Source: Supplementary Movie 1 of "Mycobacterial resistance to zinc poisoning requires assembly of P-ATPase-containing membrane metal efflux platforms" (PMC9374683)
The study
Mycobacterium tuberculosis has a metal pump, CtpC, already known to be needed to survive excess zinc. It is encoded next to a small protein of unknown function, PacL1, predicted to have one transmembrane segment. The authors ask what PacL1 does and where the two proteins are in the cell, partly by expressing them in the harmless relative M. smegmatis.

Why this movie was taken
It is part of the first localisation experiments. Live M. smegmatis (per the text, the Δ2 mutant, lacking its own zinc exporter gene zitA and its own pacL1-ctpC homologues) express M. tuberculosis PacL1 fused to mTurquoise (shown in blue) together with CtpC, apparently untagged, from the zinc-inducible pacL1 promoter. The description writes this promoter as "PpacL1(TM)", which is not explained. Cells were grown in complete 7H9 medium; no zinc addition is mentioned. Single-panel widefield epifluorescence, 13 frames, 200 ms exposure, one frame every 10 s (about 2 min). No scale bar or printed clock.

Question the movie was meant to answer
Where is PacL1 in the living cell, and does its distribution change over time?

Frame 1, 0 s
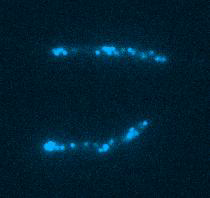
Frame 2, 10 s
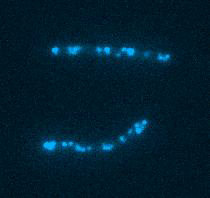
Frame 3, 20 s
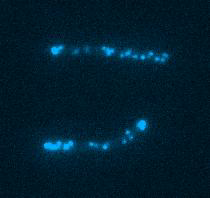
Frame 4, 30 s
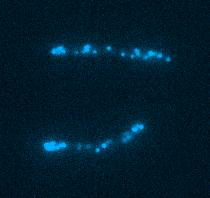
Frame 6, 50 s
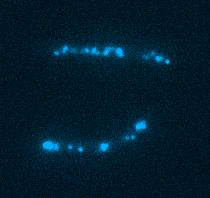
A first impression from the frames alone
A mid-length site holds PacL1 in every frame although the clusters on it keep changing. Seen: a focus or cluster lies at nearly the same mid-length point in all 13 frames. It is large at 0 s, paired at 10 s, only a small spot at 30 s, large at 60 s, one compact blob at 90 s, and a row of foci at 100 s. The notes call the site poor at 30 s, but a small focus remains there. The rest of the pattern rearranges around it. Inference: with many foci on a short rod, chance occupancy is common in any one frame, but occupancy in every frame suggests a weak fixed anchor. This could be a division site, a septum, a cell-cell junction or a membrane domain that captures PacL1 while its molecules exchange. Mycobacteria divide near mid-cell (established), so a divisome or septal membrane link is plausible but not shown.

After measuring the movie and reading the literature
Zinc-pump partner lingers at mid-length of two rods
While spots of the zinc-pump partner PacL1 reshuffle within 10 seconds, one narrow place near the middle of each of the two filmed rods stays enriched in most frames over two minutes; a dividing wall with doubled membrane is a likely cause, but it was not tested.

The cause of this site could not be tested: the movie has no septum marker, membrane dye, phase image or bleaching experiment. What can be tested is whether a fixed site exists, and it does.

PacL1 foci in these live M. smegmatis reshuffle so fast that the pattern has almost no memory after 10 s (residual lag-1 correlation 0.03 and 0.08). Averaging should flatten everything. Instead the upper track keeps one narrow maximum at 0.47 of its length. A peak lies within 2 px in 12 of 13 frames, a count no position reached in 4000 random rearrangements; with a 3 px tolerance it is weaker, p=0.03. All four split halves find it. It is dim at 30 s and lacks a distinct peak at 110 s, so 'every frame' is slightly too strong.

The first reader missed that the lower track has a weaker site at 0.56, occupied within 1 px in 12 of 13 frames. It dims in frames 9-12, and two of four split halves choose a subpolar spot instead. The claim rests on 2 of 2 tracks in one movie, no wider.

The likeliest reading is a septum or daughter junction. The excess equals roughly 0.25-0.38 µm of ordinary rod, near what two facing membranes would add, though intervals are wide and the lower estimate ranges 0.15-0.53 µm with the flank chosen. In Supplementary Fig. 8a one static cell has a bright PacL1 and CtpC focus at a visible narrowing, uncommented by the authors. Signal exchange is lowest beside the upper site (p=0.017), but in the lower track that minimum lies 9 px away. The foci are compact and off-axis rather than bands. Passive doubling would suffice; capture is not shown.

The other movies do not repeat it: 0 of 6 tracks have a comparable mid peak, and the longest CtpC track has a dark gap. They show different proteins, so they are imperfect controls. Supplementary Fig. 4a and the straight cell of Fig. 7a have no special mid spot either.

The paper reports dynamic patches and polar spots only. The nearest known result, the 2026 follow-up, says small PacL2-CtpG clusters seemed to prefer specific regions, without placing them at mid-cell. Septal signal of other mycobacterial membrane proteins is well documented, with the two-membrane explanation already offered for MmpL10. New here is only a measured persistent PacL1 site in two tracks. PacL1 normalised to a membrane dye, with a Wag31 marker, over many cells would decide between doubling and capture.

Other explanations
1. Specific capture by divisome or new-pole machinery (0.15). For: same location. Against: the excess is no larger than geometry could give, within wide limits; no marker, untested.
2. A hotspot or diffusion trap unrelated to division (0.1). For: the follow-up says small PacL2-CtpG clusters appeared to prefer specific regions; a subpolar preferred spot in the lower track rivals its mid site. Against: 2 of 2 tracks have the site near the middle.
3. Small over-expression aggregate at a new pole or bend (0.1). For: the paper reads bright polar spots so; bright vertex spots in Figs 3d and 7a. Against: the site varies threefold in brightness and is dim at 30 s.
4. Chance occupancy (under 0.05 upper; about 0.1 lower). Against: shift, block and split-half tests. For, lower only: failed split halves and p=0.12 for one block statistic.
5. Camera, drift or compression artefact (under 0.03). Against: checks.

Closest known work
Nearest: PMC13043812 (opened; EMBO J 2026 follow-up). Same: PacL family, M. smegmatis, small mobile clusters that 'appeared to preferentially localize to specific regions where they interact with one another', plus immobile polar ones. Differs: PacL2-CtpG; regions not placed at mid-cell; no keyword hit for septum or division. Its movies were not seen.
PMC10148836 (opened): MmpL3 and MmpL10 septal signal in dividing M. smegmatis, MmpL10's possibly from two inner membranes. Differs: other proteins, Wag31 marker, cell-cycle timescale.
PMC4016276 (opened): MmpL3 and FAS-II at poles and septum; mid-cell foci become new-pole foci. Differs: envelope proteins, hours.
PMC13460109 (opened): review, no keyword match. PMC3438161 and PMC6787098: abstracts only.
Left as new: a measured persistent mid-length PacL1 site against 10 s reshuffling, in 2 tracks.

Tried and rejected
Chance occupancy: rejected for the upper track, less firmly for the lower. Hot column near the image centre, since both sites lie at x=104-107: rejected. Drift: rejected. Same site in CtpC and Rv1488 movies: not found; largest narrow mid contrast is 1.12-1.33 in 6 tracks, against 1.72 and 2.17 here. The contrast ratio and excess depend on flanks in the lower track, because of a sparse gap beside the site. Barrier test: also low p in some tracks of other movies (0.026, 0.003, 0.012), so not proof of a septum. Shift-test p values on Rv1488 tracks are unusable as controls: stable broad brightness differences make them significant too.

